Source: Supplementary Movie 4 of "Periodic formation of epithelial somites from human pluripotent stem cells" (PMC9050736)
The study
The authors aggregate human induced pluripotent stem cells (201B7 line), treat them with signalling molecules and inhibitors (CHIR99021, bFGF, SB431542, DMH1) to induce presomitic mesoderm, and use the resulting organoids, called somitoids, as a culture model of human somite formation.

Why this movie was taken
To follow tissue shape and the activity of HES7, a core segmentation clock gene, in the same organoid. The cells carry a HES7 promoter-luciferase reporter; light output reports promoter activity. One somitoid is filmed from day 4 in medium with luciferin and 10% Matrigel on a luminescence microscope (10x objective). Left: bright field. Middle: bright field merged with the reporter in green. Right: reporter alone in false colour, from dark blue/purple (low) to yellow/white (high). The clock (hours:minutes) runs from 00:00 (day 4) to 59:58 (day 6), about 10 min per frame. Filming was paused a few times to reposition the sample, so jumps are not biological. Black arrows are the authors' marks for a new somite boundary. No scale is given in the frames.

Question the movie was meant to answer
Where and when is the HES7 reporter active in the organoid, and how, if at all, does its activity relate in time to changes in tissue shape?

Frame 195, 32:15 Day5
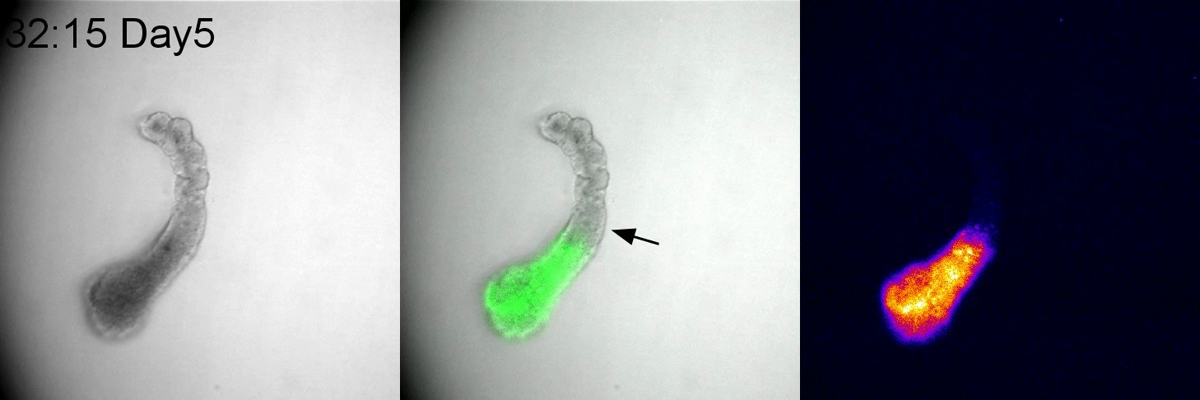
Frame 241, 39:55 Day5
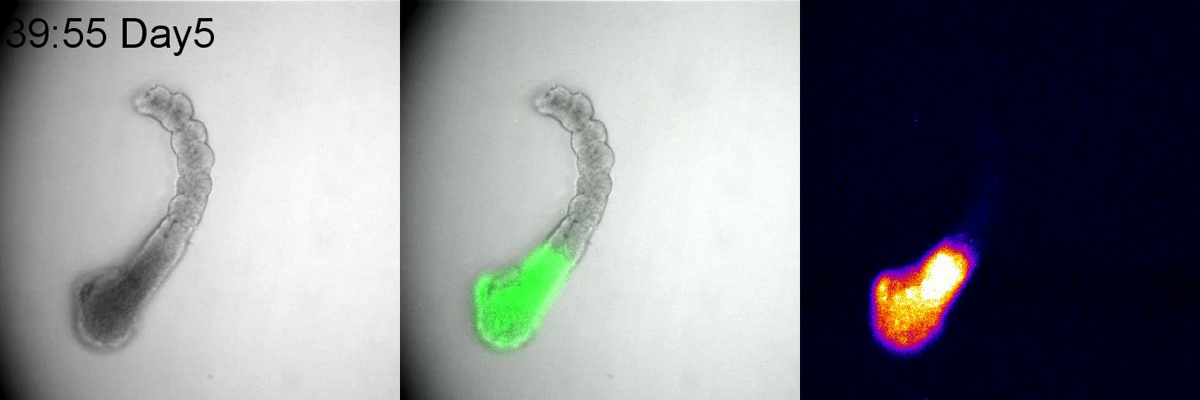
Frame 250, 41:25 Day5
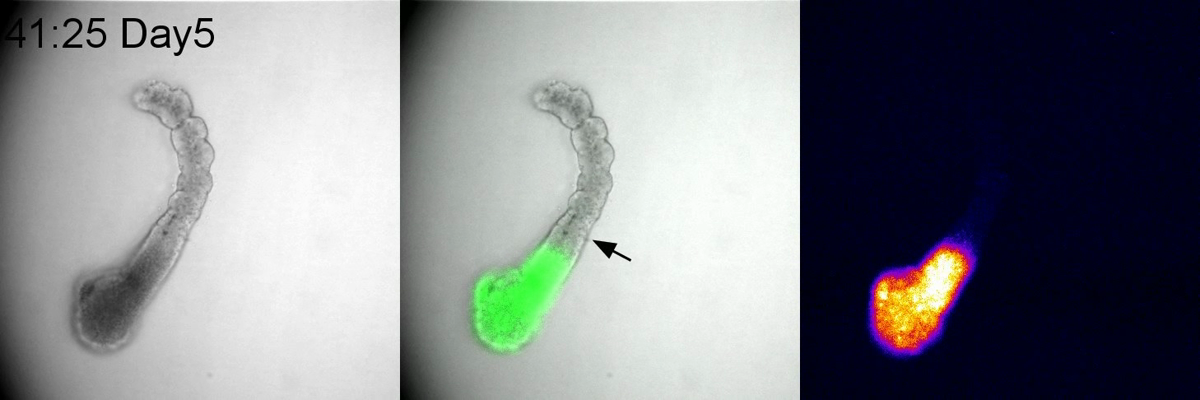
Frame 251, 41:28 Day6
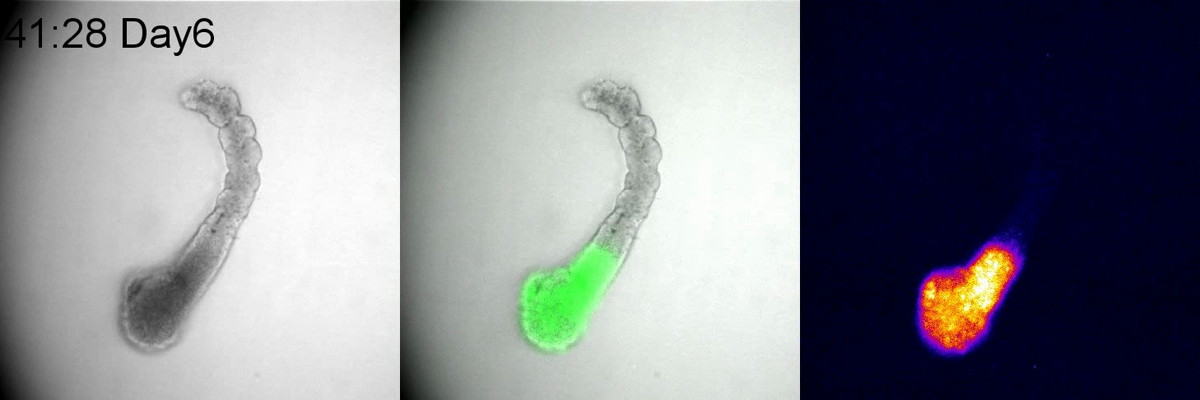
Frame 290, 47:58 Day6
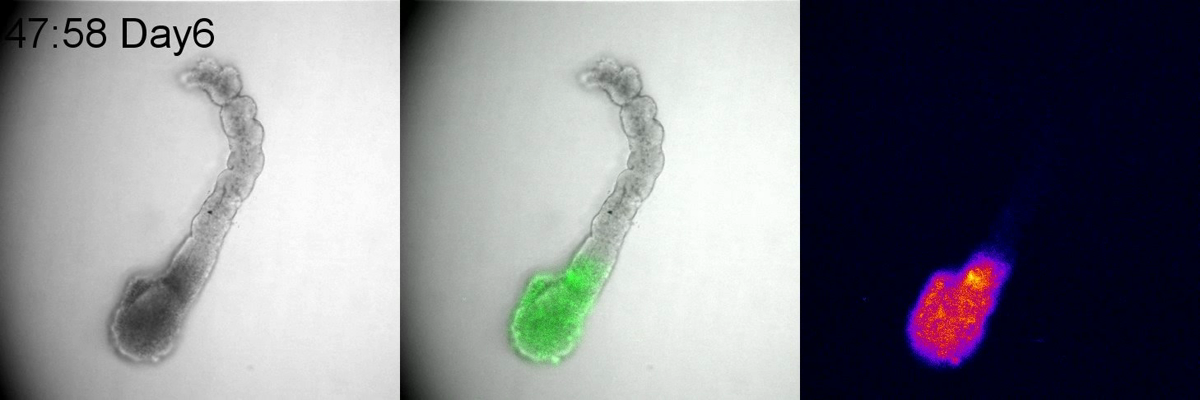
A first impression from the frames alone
Wave order inverts: the pole goes from leading the neck to lagging behind it. Seen: in early cycles activity starts in the broad pole and reaches the neck later (frames 21, 52, 83, 114). The lead shrinks, and from about 38 h the neck lights while much of the pole is still low (frames 238, 269, 299-303). Known: in embryos waves run posterior to anterior, and in zebrafish a shortening presomitic tissue gives the anterior end a shorter apparent period (Doppler-like effect). Inference: a shrinking wave-bearing domain could bring the lead down to zero, but could hardly turn it into a lag. The inversion therefore suggests that the pole's own clock has slowed or uncoupled, so one boundary per pulse at the front may not need a leading posterior pacemaker.

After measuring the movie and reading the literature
Organoid's tail end slips from leading to lagging
In the one human somite-forming organoid filmed, the rounded tail end pulses about 80 minutes before the tissue next to the new somites at first, but drifts until it pulses about 50 minutes after it, while new somite boundaries are still marked roughly every five to six hours.

First, the limits. This is one organoid; no other reporter movie is available, cells cannot be tracked, and the cause is untested.

The segmentation clock normally sweeps from the posterior growth zone towards the forming somites. Here that order changes over two and a half days. I recovered reporter intensity from the false colour, followed the long axis, and timed each pulse in the rounded pole and in the neck behind the newest somites. The pole leads in 11 of 11 extrema up to 28 h, by 80 min at first, and lags in 7 of 7 from 40 h, by about 30-65 min. All 20 pole tiles agree at both stages, and the green overlay gives the same late lags. Synthetic in-phase clocks with a fading pole, clipped neck and glare never give a positive lag. The observation is confirmed, except that frames 299-302 are an imaging fault.

The change is gradual. The pole's period is longer throughout: 5.04 against 4.85 h early, 5.30 against 5.03 h later. Meanwhile the pole dims and rounds off behind a crease. The simplest account is a phase slip between a fading posterior body and the remaining presomitic tissue.

Several measurements limit this. The detrended lag levels off near 50 min after 45 h, and the last raw peak lag is 34 min, which argues against freely running, uncoupled clocks. The neck leads the front-edge region clearly only until about 43 h; later they are nearly together, although the outermost edge still trails in the profile. Lag is uneven within the late bulb, so a change in which cells supply the light remains open. Slower reporter turnover could add up to 75 min, enough for the final lag though not the 130 min swing. Shortening alone is unlikely, since the lit axis lengthens and then stays nearly constant.

Boundaries are still marked at about 46, 51 and 57 h, near neck peaks at 45.5, 50.6 and 55.7 h. That is correlation and does not show that a leading pole is dispensable.

The authors plot this sample's phases only to about 39 h, where the lead has vanished, and say day 6 waves became less visible. The nearest paper I opened reports NOTCH1-mutant somitoids whose HES7 activity starts mid-tissue. What remains new is a gradual lead-to-lag slip in an unperturbed organoid. Supplementary Fig. 11b, the Source Data and two major somitoid papers were not available, so it may be known there.

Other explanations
1. Changing cell composition: different cells supply the late pole light, e.g. PSM around the core or the side lobe that merges with the neck cap. For: visible reshaping, uneven lag within the bulb. Against: the drift is gradual from the start, and a pole region away from the lobe gives the same lag. Not excluded without tracking. About 22%.
2. Slower reporter turnover in an ageing pole. Maximum extra lag at a 5 h period is 75 min, with strong amplitude loss. It cannot give the whole ~130 min swing, but could give the final ~50 min lag; the levelling-off and damping fit this. About 17% as main cause of the sign change.
3. Doppler or shrinking domain alone. The lit axis did not shrink overall (87 px at 0 h, 133 at 26.6 h, 121 at 59.8 h), though the bright PSM part did. Theory changes apparent period but keeps the posterior as source. About 4%.
4. Fading baseline, saturation or glare. In-phase synthetic clocks gave 0 to -10 min, never a positive lag. About 2%.

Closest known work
Nearest: PMC12404203 (opened). Human somitoids; wild type shows posterior-to-anterior HES7 waves, while NOTCH1 S2513A mutants start in the PSM centre and spread in different directions. Same: loss of posterior origin in somitoids. Left as new: in an unperturbed organoid, a gradual measured slip from lead to lag.
- PMC9050736 (source, opened): same sample, lead vanishing by about 39 h plotted; sign change not reported.
- PMC5497808 (opened): zebrafish theory and data; anterior period shorter than posterior, waves still start posteriorly. No inversion in passages read.
- PMC11643631 (opened): isolated zebrafish tailbud and PSM cells slow, then arrest; possible cell-intrinsic reason for a slowing pole. No tissue inversion in passages read.
- PMC11165719 (opened): self-organised phase waves without frequency gradient. No lead-to-lag switch in passages read.
- PMC2836991 (abstract only): chick oscillator stops before all mesoderm is segmented.
Miao 2023 and Yamanaka 2023 (human somitoids/axioloids) did not come up in searches and were not read.

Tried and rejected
Tested and rejected as cause: neck saturation, detrending width, log versus linear scale, region placement and side lobe, dimmed frames, glare and fading baseline (synthetic control), loss of total lit length. Narrowed after checking: a neck origin spreading both ways holds clearly only to about 43 h in the front-edge region; 'uncoupled' is dropped because the lag levels off. Green overlay relied on only from 40 h. Not run: tissue-frame tracking, repeats in other reporter samples. Ten searches found no lead-to-lag inversion in wild-type tissue.

